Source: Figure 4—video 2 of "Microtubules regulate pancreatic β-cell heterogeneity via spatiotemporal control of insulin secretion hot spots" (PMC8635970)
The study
The authors attach whole mouse islets to a coating of human vascular extracellular matrix, change microtubule stability with drugs, stimulate with glucose, and map where and when single β-cells release insulin.

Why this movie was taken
It is a crop of one β-cell from a larger islet recording. The islet was pre-treated with nocodazole (5 µM, at least 4 h), which depolymerizes microtubules, and stimulated with high glucose (20 mM); a companion movie shows a control (DMSO) cell. The grey signal is FluoZin-3, a dye that stays outside cells and fluoresces on binding zinc; zinc is packed with insulin in granules, so a brief flash reports one release event. TIRF microscopy views the cell surface facing the coated glass. Each image is a projection of five frames in time, 325 ms per slice. The clock (min:s) runs from 00:54 to 06:50 of the recording, which began within 2 min after glucose was added. Many file frames are repeats. Scale bar 2 µm. Cell borders are not drawn, and the dark area at upper right late in the movie is not explained.

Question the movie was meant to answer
In a glucose-stimulated β-cell treated with nocodazole, where and when do insulin release events occur, and how are they distributed over the imaged surface?

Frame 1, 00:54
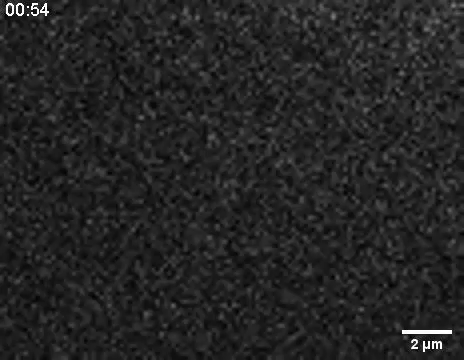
The β-cell is pressed against vascular matrix, a stand-in for the capillary-facing surface where β-cells normally direct much of their secretion. It stores insulin crystallized with zinc in dense granules. From other work, glucose metabolism raises ATP, which closes K-ATP channels; the membrane depolarizes, calcium enters through voltage-gated channels, and SNARE proteins fuse docked granules with the plasma membrane. Zinc then escapes with the insulin and meets extracellular FluoZin-3, so each fusion should appear as a brief local flash. Microtubules carry granules through the cell, and other studies suggest that they also withdraw granules from the membrane, limiting how many can be released. Nocodazole has had hours to dismantle that network, so the experiment asks where and when granules fuse without it.

At this moment the cell shows no resolvable release: the matrix-facing membrane gives only faint, fine-grained signal, and the close-up contains no spot that stands clear of it. Glucose has been present for roughly one to three minutes, so the cell is probably still building toward depolarization and calcium entry, although a pause between fusions would look the same. Losing microtubules has evidently not produced continuous release here, but one quiet frame cannot establish a basal rate.

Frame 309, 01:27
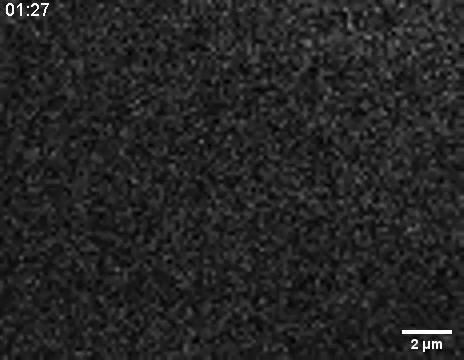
The β-cell begins to release insulin within this half minute, although it is quiet again at 01:27. After a doubtful trace at 00:58, FluoZin-3 flares at 01:03 around a core about 2 µm wide. At 01:14 a far brighter flare follows about 1 µm away, with a core 4–5 µm wide that saturates the image and a haze of more than 10 µm cut by the crop margin. A weak, diffuse cloud at 01:18 lies about 6 µm from that flare.

The membrane is at background in the images about 0.65 s before and after each flare, so the zinc binds dye and dilutes from the thin cleft in about a second or less. The 01:14 flare is large enough for several granules fusing together, though one granule with much zinc is possible.

Glucose has acted for roughly one to three and a half minutes. Two strong releases so close together fit a short metabolic lag ending in calcium entry, though calcium is not imaged and occasional spontaneous fusion remains possible. Both lie near the margin, so a neighbouring cell could be the source.

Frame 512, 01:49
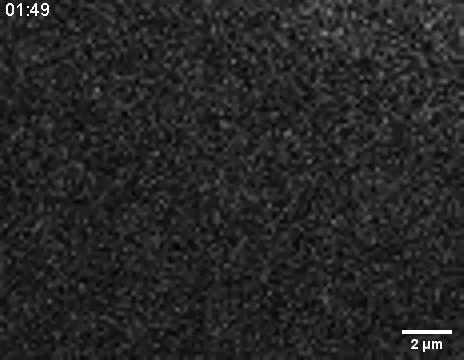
The β-cell releases insulin at several places near the crop margin. At 01:29 a strong FluoZin-3 flare, with a haze spanning more than 6 µm, is cut off by the margin about 1.5 µm from the 01:14 site; it may come from an adjacent cell. Smaller releases follow: a spot about 1 µm wide at 01:34, a compact flash at the margin at 01:36, and a diffuse glow at 01:40.

At 01:42 a compact spot stands inside a haze several micrometres wide that is offset to one side. Some haze is probably zinc spreading in the thin cleft between membrane and matrix, but the offset suggests a second source, such as another fusion close by or out of focus. Each flare is absent from the next image, about 0.65 s later.

Glucose has now acted for roughly two to four minutes. Repeated release over some twenty seconds makes calcium-driven fusion likelier than chance spontaneous events. Most releases so far favour one side of the imaged membrane, but without cell borders this may mean one cell's active patch or two cells. The membrane is quiet by 01:49, so discharge is not continuous.

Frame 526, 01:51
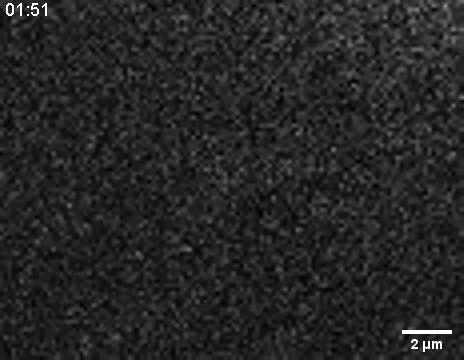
The β-cell probably releases another packet of insulin, about nine seconds after the one at 01:42. At 01:51 FluoZin-3 brightens over several micrometres of the matrix-facing membrane, with a weak focus under 2 µm wide inside the haze, and within about a second both are gone. One granule fusing at the focus could account for this, with zinc spreading through the thin cleft and diluting away. The haze is wide for so faint a focus, however, so zinc from a neighbouring or out-of-focus fusion may contribute.

A patch about 7 µm from the focus briefly darkens below its resting level. Tight adhesion that excludes dye would not come and go so fast, so this may be a processing effect, perhaps subtraction of an earlier flash there, and I would not count it as a release site.

This event is weaker than the flares at 01:14 and 01:29, so release varies from fusion to fusion in size, focus or number of granules. Secretion remains intermittent: the membrane is quiet again at the end.

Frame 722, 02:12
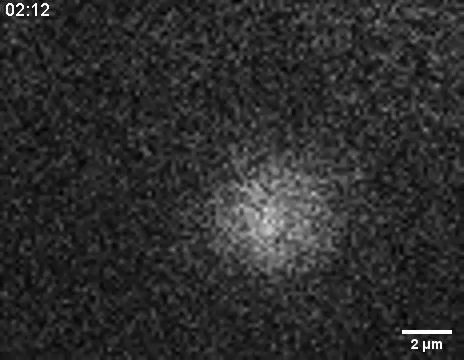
The β-cell releases insulin strongly and leaves some zinc behind. At 01:55 FluoZin-3 flares around a core over 1 µm wide, with a haze spanning more than 10 µm. The haze is lost within about 0.65 s, but a weak spot under 1 µm wide stays beside the core: averaged over successive images, the signal there rises from background before the flare to a clear step after it, then falls to roughly half by 02:12 without vanishing. Earlier flares left no such residue. The granule probably kept part of its zinc-insulin core at the fusion site, dissolving slowly or escaping through a narrow pore; zinc held in a tight pocket would look similar.

At 02:04 a dim cloud 4–5 µm wide, with no core, appears about 4–5 µm from the 01:55 site, and a faint glow shows at the margin; both are brief. At 02:12 a stronger cloud, again about 5 µm wide, marks another site about 2 µm from the 01:55 one, probably caught after its zinc had begun to dilute.

Brief releases at neighbouring but separate places fit calcium entry acting on a few fusion-ready granules. The control is needed to say what microtubule loss adds.

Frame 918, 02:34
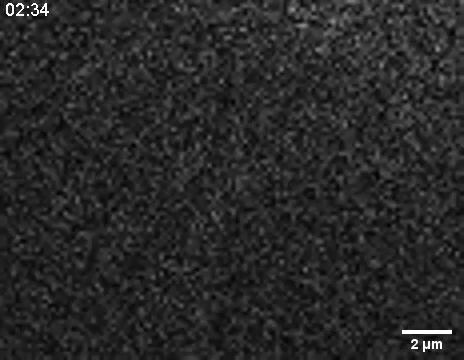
The β-cell enters a burst, releasing insulin at least eleven times between 02:19 and 02:33. Along the bright-background margin FluoZin-3 flares at 02:19, 02:21, 02:22, 02:24, 02:26, 02:31 and twice at 02:33, some compact and others spread over about 4 µm. Meanwhile the interior releases powerfully at 02:23: a saturated core about 5 µm wide in a haze exceeding 10 µm, large enough for several granules together. A smaller flare follows at 02:29 only about 0.3 µm from it, so this patch is used twice within six seconds.

A compact flare at 02:22 occurs in the same image as one at the margin about 19 µm away. That is wider than most single β-cells, so at least one of the two probably belongs to a neighbour.

Nearly every flare clears by the next image, about 0.65 s later, and the membrane is quiet at 02:34. A run this dense fits sustained or repeated calcium entry acting on many fusion-ready granules, as expected early in the glucose response, though calcium is not imaged. Flares returning near earlier ones suggest preferred sites, while their spread rules out a single hotspot.

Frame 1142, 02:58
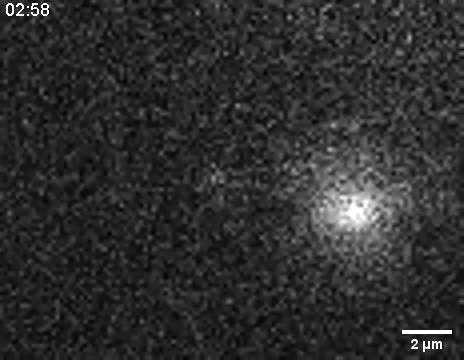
The β-cell continues to release insulin, ending with a strong flare at 02:58. Along the bright-background margin FluoZin-3 flares at 02:39, 02:44 and 02:45. At 02:42 a flare with a haze over 5 µm wide lies about half a micrometre from the 01:03 site, so that place may have been reused after more than a minute and a half. After a lull of some eight seconds broken only by a weak margin glow at 02:53, two flares at 02:56 and 02:58 lie about 8 µm apart, the second with a core 2–2.5 µm wide in a haze of several micrometres. Each is at background in adjacent images, so zinc dilutes within about a second.

From about 02:49 a faint spot under 1 µm wide turns on in the interior and then persists, less than 1 µm from the 01:55 residue. It neither spreads nor clears, so it is probably retained granule cargo or trapped zinc, not a series of fusions.

Roughly three to five minutes into glucose, release is frequent but still comes as separate discharges, plausibly following calcium pulses.

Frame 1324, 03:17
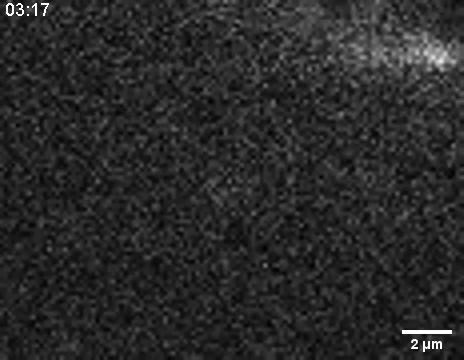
The β-cell releases less often after 02:58, with weak flares along the bright-background margin at 02:59 and 03:07, then clearer release at two places. At 03:15 FluoZin-3 forms a compact, uneven patch about 2 µm wide in the interior, gone by the next image. It lies within 1 µm of the persistent weak spot but is brighter and brief, so it is probably a separate fusion, perhaps at a membrane patch with shared release machinery.

At 03:17 a focus 1–2 µm wide appears at one end of a band some 5 µm long, about 7 µm from the 02:58 site. Zinc spreading from one fusion or a row of small ones could make it. The band borders a dark zone that flickered on briefly before 03:04 and appears where background had been brightest. The dark zone lacks normal grain, which suits clipped or over-subtracted signal better than a cell edge, and the same effect may shape the band.

The persistent interior spot still glows faintly in nearly the same place. Its steadiness fits retained cargo or trapped zinc better than repeated fusion.

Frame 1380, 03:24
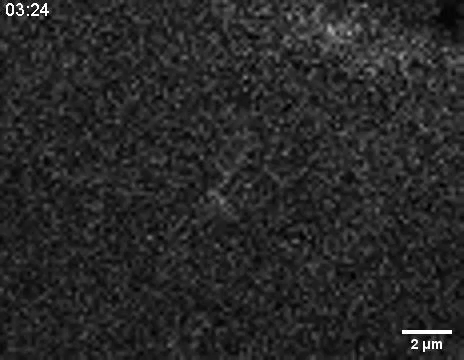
The β-cell makes no strong release in these seven seconds, in contrast to the dense run between 02:19 and 02:45. At 03:18 the brightest FluoZin-3 signal lies about 2–3 µm along the band bordering the dark zone, and by 03:20 most of it is gone. Weaker signal then returns along this border, ending at 03:24 in a small focus about 4 µm from the 03:17 one. Zinc from one fusion should spread and fade, so shifting foci could mean several small fusions. But they track a border where background is bright and the image appears clipped, so I would count only the 03:18 patch as probable release. An adjacent cell could be its source.

The weak interior spot glows in nearly every image, roughly 1 µm wide, without flaring or clearing. That suits slow zinc escape through a narrow pore, or retained or trapped zinc, better than separate full fusions, each of which should clear within about a second.

The rest of the imaged membrane stays quiet, which fits a pause between calcium pulses, though a temporary shortage of fusion-ready granules is also possible.

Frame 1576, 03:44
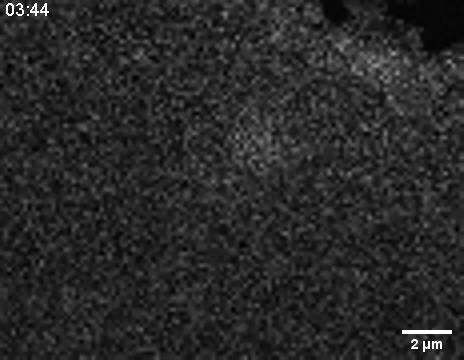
The β-cell releases insulin strongly in the interior at 03:32. FluoZin-3 shows a compact flare with a core about 2 µm wide and, in the same image, a broad cloud about 6 µm across centred some 4 µm away. The sharp core suggests a fusion caught early, whereas the coreless cloud probably marks another whose zinc had already spread. Near-simultaneous release at two places would fit one calcium pulse reaching fusion-ready granules at both, though chance could do the same. Both are gone by the next image, about 0.65 s later.

The compact flare lies about 1 µm from the persistent weak spot and from the 02:23 release, so this interior patch is used repeatedly. The weak spot remains afterwards.

Smaller flares appear at the margin beside the dark zone at 03:25, 03:28, 03:38 and 03:39, at shifting positions. At 03:44 a diffuse cloud 2–3 µm wide, with no core, appears about 2 µm from the weak spot, probably a small release already diluting.

The dark zone grows, shrinks and regrows within seconds and lacks normal grain, more like clipped signal than a moving membrane.

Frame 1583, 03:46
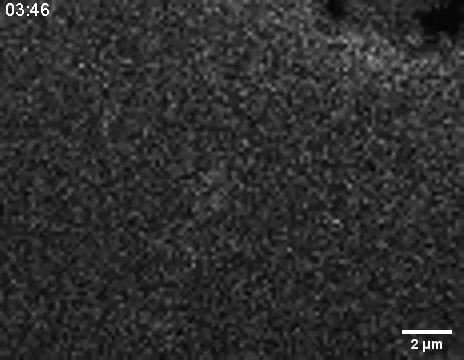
The β-cell clears the interior release within about a second: the FluoZin-3 cloud seen at 03:44 is lost in the background by 03:45, with no new flare there. That fits one small fusion whose zinc was already diluting, and shows again that zinc can escape quickly from the cleft under this part of the membrane.

The patch beside the dark zone stays 2–3 µm long at 03:46, somewhat weaker. Further small fusions or zinc held in a tighter space could sustain it, but persistent bright background at the clipped border could too; with no distinct new focus, I would not count it as release.

About 2 µm from the vanished cloud, the weak interior spot still glows. It outlasts the cloud, so the two have different sources: the cloud behaves like freely diluting zinc, and the spot like zinc or granule cargo that stays put. No strong fusion occurs, so secretion remains intermittent.

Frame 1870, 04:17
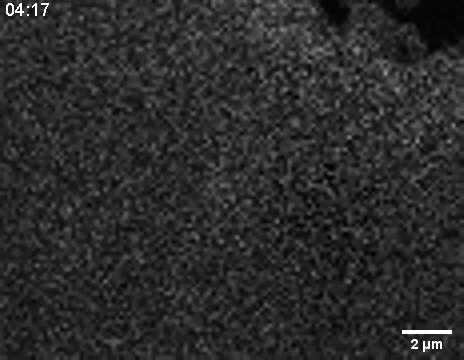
The β-cell makes three clear releases, widely spaced. At 03:52 FluoZin-3 flares around a core about 2 µm wide, on the side of the imaged membrane farthest from the dark zone. At 04:00 a compact flare under 2 µm wide appears beside the dark zone, about 12 µm away, and a weaker flash lies at that margin at 03:54. At 04:07 the strongest of the three shows a core 2–3 µm wide with a haze of several micrometres, less than 2 µm from the 02:58 site. Each is gone by the next image, as expected if one granule, or a few together, emptied and the zinc diluted through the cleft.

The compact, brief 04:00 flare is better evidence of real release at the dark-zone border than the persistent band, which may partly be a processing effect.

At 03:51 a faint cloud 2–3 µm wide returns within about 0.2 µm of the 03:44 one, suggesting a second small release there. About 5 µm from the 04:07 flare, a patch drops below resting level and recovers, probably by subtraction, so I would not count it.

Some four to six minutes into glucose, clear releases come about seven seconds apart at scattered sites, with signs of reuse.

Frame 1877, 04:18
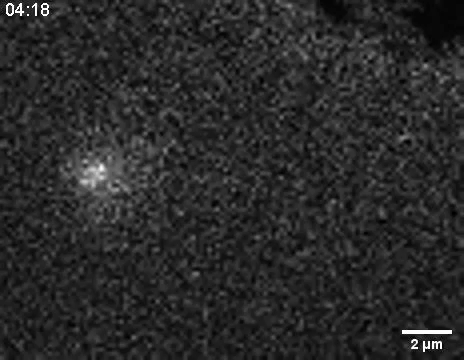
The β-cell releases insulin again about 11 seconds after the 04:07 flare. FluoZin-3 lights a core 1–2 µm wide inside a haze of about 4 µm, where the membrane was at background in the preceding image, less than a second earlier. That fits a fusion pore opening and zinc escaping quickly into the cleft. The core is still distinct, so the fusion was probably caught early. Its speckled look is near the noise and does not show separate granules, though several fusing together remain possible.

This site lies about 12 µm from the band beside the dark zone, which hardly changes, so zinc spreading from that band cannot explain it. It is between 3 and 4 µm from the 03:52 release, so this side of the membrane has now secreted twice within half a minute, though at different points. Still, 12 µm is about the width of a whole β-cell, so without borders a neighbouring cell could be the source.

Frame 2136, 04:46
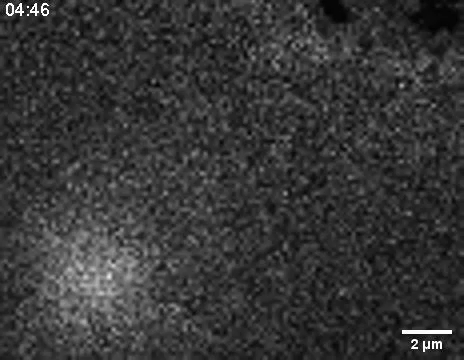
The β-cell releases insulin at several separate sites, with a lull before the last. The 04:18 flare clears within about a second, and at 04:22 FluoZin-3 flares again, about 2 µm wide and less than 1 µm away. Because the membrane was at background between them, this is a second release rather than lingering zinc.

At 04:27 a compact flare 1–2 µm wide appears beside the dark zone, about 9 µm away, and is gone in the next image. Its brevity marks real release at this edge better than the persistent band does. A dim cloud at 04:29 lies between 1 and 2 µm from the 04:18 site.

After some 16 seconds without clear release, a cloud about 4–5 µm wide appears at 04:46, between 4 and 5 µm from the 04:18 site. Its weak core suggests zinc already diluting, or several granules fusing together. Three nearby but non-identical releases between 04:18 and 04:29 suggest local grouping without one fixed release point. Bursts with pauses probably follow calcium pulses, though temporary shortage of fusion-ready granules could also cause a pause.

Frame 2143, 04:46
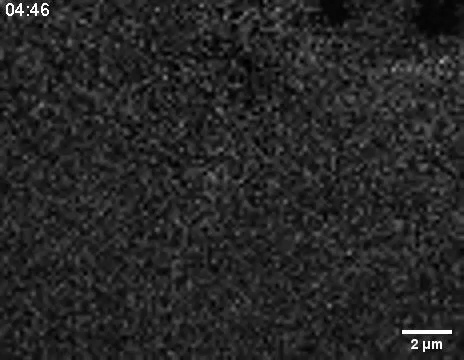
The β-cell clears the last release in under a second: the FluoZin-3 cloud, about 5 µm wide, is lost in the background while the clock still reads 04:46, with no core or residual glow. Small molecules can diffuse several micrometres well within a second, so zinc diluting out of the cleft could account for this. It fits one brief discharge, from one granule or several together, already spreading when caught, and argues against a slow leak or trapped zinc at this site.

This rapid clearing contrasts with the weak interior spot, which has glowed since about 02:49, so the cleft as a whole does not hold zinc back.

The patch beside the dark zone also weakens, but the background dims across much of the field, so part of that is probably processing. No new flare appears, and secretion remains intermittent.

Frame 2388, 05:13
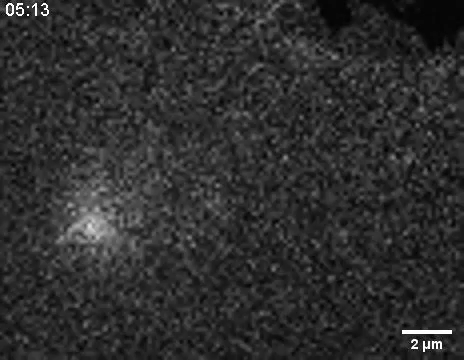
The β-cell secretes steadily in this half minute, with five clear releases before the one at 05:13. At 04:48 FluoZin-3 flares strongly around a core about 3 µm wide in a haze of about 9 µm; at 04:54 another flare lies about 2 µm from it. At 04:57 two sites release in the same image, about 7–8 µm apart: one is less than 1 µm from the 02:23 site, the other at the crop margin. At 05:08 a flare appears about 3 µm from the dark zone. Each clears by the next image, so these are separate discharges of one or a few granules, not continuous leakage. Simultaneous release at distant sites fits a shared calcium rise, though chance or a neighbouring cell is possible.

At 05:13 a flare with a core about 2 µm wide lies about 2 µm from the 04:18 site. Its haze reaches several micrometres toward the interior but stops sooner on the opposite side. Zinc is probably spreading unevenly through the cleft, perhaps because tight adhesion or a cell border blocks it, though a second, out-of-focus fusion could also skew the cloud.

The weak interior spot persists throughout.

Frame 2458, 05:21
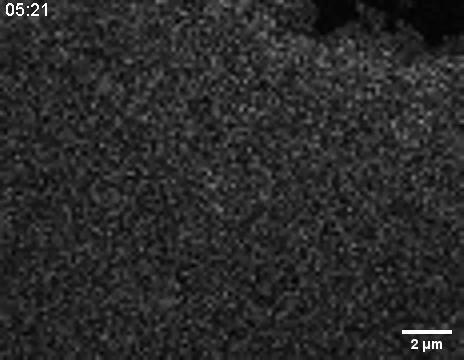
The β-cell clears the 05:13 release within about a second, then releases strongly again at 05:20, about 7 µm away in the interior. By 05:14 the first FluoZin-3 core and its lopsided haze are lost in the background, so whatever skewed that cloud did not hold zinc back for long.

The 05:20 flare has a core 2–2.5 µm wide in a haze of several micrometres, and it too is gone by 05:21. It lies less than 1 µm from the 04:54 release and between 1 and 2 µm from the compact 03:32 one. Returning so close suggests a patch of membrane where granules dock or fuse readily, although several granules can fuse near each other by chance when release is this frequent.

Beside the dark zone, signal strengthens slightly at 05:18 along a band some 4–5 µm long, without a compact core, and weakens by 05:19; I would not count it, given the processing doubts there. The persistent interior spot, about 2 µm from the 05:20 flare, remains weak. Secretion continues as separate discharges some seconds apart.

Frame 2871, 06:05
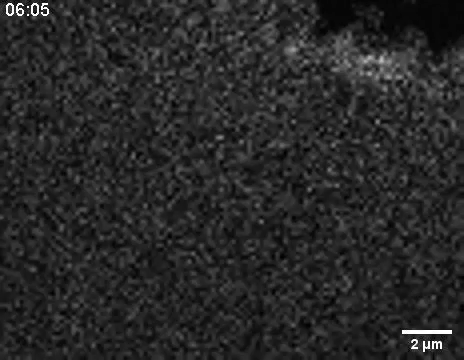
The β-cell makes its largest release of the movie so far at 05:52, the third in one patch within about 18 seconds. FluoZin-3 shows a diffuse flare about 4–5 µm wide at 05:34, a compact one at 05:38 about 1 µm away, and at 05:52 a saturated core nearly 8 µm wide less than 1 µm from the second. The strong 04:07 and 02:58 releases lay within about 2 µm of this patch. Repeated use suggests a local hot spot holding docking and fusion machinery. The 05:52 flare is wide enough for several granules fusing together, or compound fusion of one granule with another, though a single zinc-rich granule cannot be excluded. All three clear by the next image.

After that the membrane shows only weak signal beside the dark zone at 05:46, 05:55 and 06:05. The 06:05 patch, 3–4 µm long and brightest over about 2 µm, is probably a small release, though processing near this border keeps it tentative.

The quiet after 05:52 may be a pause between calcium pulses or, more speculatively, local depletion of fusion-ready granules after the large discharge.

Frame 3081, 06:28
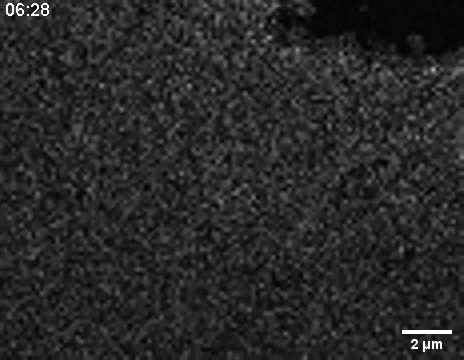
The β-cell releases insulin once more, returning to the hot spot of 05:34–05:52, then shows no clear fusion to 06:28. At 06:09 FluoZin-3 forms a diffuse cloud 4–5 µm wide with no sharp core, centred within about 0.3 µm of the 05:52 flare, and it is lost in the next image. Zinc from one granule, or from several fusing together, was probably already diluting through the cleft when caught. It is much weaker than the 05:52 flare, but it shows that this patch can still fuse granules 17 seconds after a large discharge, so depletion there is incomplete.

The edge patch of 06:05, about 8 µm away, has largely cleared within a second or two, which favours a brief release there, although faint glow persists along the border.

The weak interior spot stays in the same place, somewhat dimmer than two minutes earlier. A slow decline suits retained granule cargo or trapped zinc gradually dissolving better than repeated fusion.

Six to eight minutes into glucose, clear releases have become sparse compared with the run around 02:19–02:45.

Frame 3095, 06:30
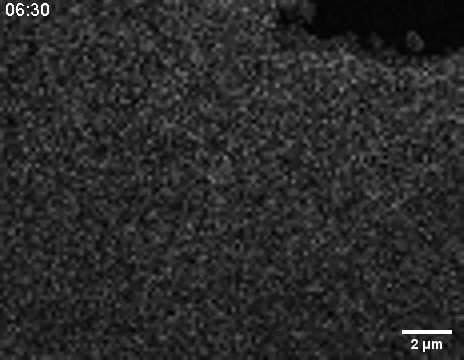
The β-cell makes no resolvable insulin release over these two seconds, extending the lull since the 06:09 cloud to about 21 seconds. FluoZin-3 stays at its grainy resting level over the matrix-facing membrane, with no focus that brightens and spreads.

A few specks beside the dark zone at 06:28 are gone by 06:29 and do not exceed the flicker, so I would not count them as release. The weak interior spot is close to the noise here and has been dimming, which still suits slowly dissolving cargo or trapped zinc.

The pause is longer than most earlier ones, so release may be slowing, either because calcium pulses are further apart or because fewer granules are ready to fuse; the movie shows neither. It also shows again that microtubule loss does not leave this membrane secreting continuously.

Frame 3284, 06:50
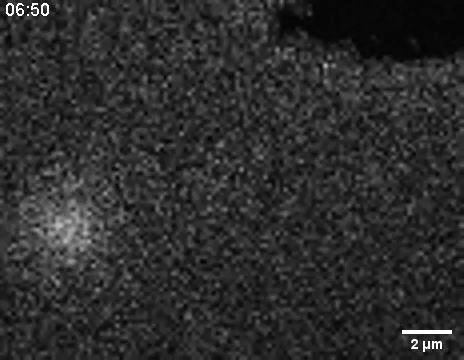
The β-cell resumes strong release at 06:34 and again at 06:50, the last moment of the movie. At 06:34, after a lull of about 25 seconds, FluoZin-3 flares around a core about 3 µm wide with a haze exceeding 10 µm, between 1 and 2 µm from the 05:20 site; it is gone by the next image. A faint, brief patch about 1 µm wide at 06:40 may be a minor release. At 06:50 a core about 2 µm wide lies inside a roughly rounded haze of several micrometres. One granule, or several together, probably fused shortly before and its zinc was spreading through the cleft; clearance is not seen.

The last site is about 1 µm from the 05:13 release and over 10 µm from the dark zone, so that part of the membrane may have been used repeatedly, though a neighbouring cell remains possible. The weak interior spot is still just detectable.

Fusion-ready granules therefore remain some seven to nine minutes into glucose. Across the movie, release without microtubules comes as brief discharges at many sites, several of them revisited. Whether nocodazole causes this pattern needs the control cell.

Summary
In β-cells, glucose metabolism is known to close K-ATP channels, let calcium in and trigger granule fusion. Zinc leaves with insulin, so FluoZin-3 flashes report release. This nocodazole-treated cell was already releasing at 01:03 and 01:14, after a short quiet that could be metabolic lag. Release became densest at 02:19–02:45, with about 14 clear flares in 26 seconds, including a very large one at 02:23. It then continued at a lower rate, with strong flares at 02:58, 03:32, 03:52, 04:07, 04:48, 05:20 and 05:34. The largest came at 05:52, followed by sparser release to 06:34 and 06:50. More than 40 clear flares were seen. Nearly all returned to background within about 0.65 s, which fits brief discharges of one or a few granules whose zinc dilutes quickly. Microtubule loss therefore did not produce a continuous leak. Calcium pulses are a plausible cause of bursts and pauses, but calcium was not imaged.

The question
The movie answers this largely for this cell. Release ran from about 01:03 to the end, with an early dense run and pauses that reached about 25 seconds late on. Sites were spread over much of the imaged surface, yet several patches were revisited. Six releases, from 02:58 to 06:09, fell within about 2 µm of one another; others returned within about 1–2 µm in the interior (02:23, 02:29, 03:32, 04:57). Many early flares lay along the bright-background margin that later darkened; this dark zone lacks grain, is probably clipped or over-subtracted signal, and may hide release. Dispersed release with local grouping fits best, but overall grouping was only weakly above random placement. In the companion control cell, 35 clear flares in about three minutes all fell in one half of its view and were more tightly grouped. One cell of each kind, with different crops and no borders, cannot show that nocodazole caused the difference. Other studies find that depolymerizing microtubules raises glucose-stimulated secretion [PMC10250740]; these two crops cannot test that.

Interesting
1. One patch about 2 µm wide released six times, including the largest flare, at 05:52, and a weaker one 17 seconds later. It may be a hot spot with docking or fusion machinery that works without microtubules. Confidence is moderate for reuse of the patch and low for the cause, since chance grouping this strong arose in roughly 7% of random placements. Testing: image labelled ELKS or calcium channels, and compare event spacing across many cells.

2. After the 01:55 flare a weak spot remained, and a second appeared less than 1 µm away at about 02:49 and lasted for minutes, dimming slowly. Almost every other flare left nothing. A granule may have kept an undissolved zinc-insulin core, or zinc may have been trapped. Confidence is moderate that the signal is real and fixed in place, low for its cause. Testing: image a granule cargo with a pH-sensitive reporter alongside FluoZin-3, and add a zinc chelator.

3. Flares differed greatly in size, from cores about 1 µm wide to one nearly 8 µm wide at 05:52. The largest may be several granules fusing together or compound fusion, but single granules could differ in zinc content. Confidence is low. Testing: label granules and count how many disappear at each flare.

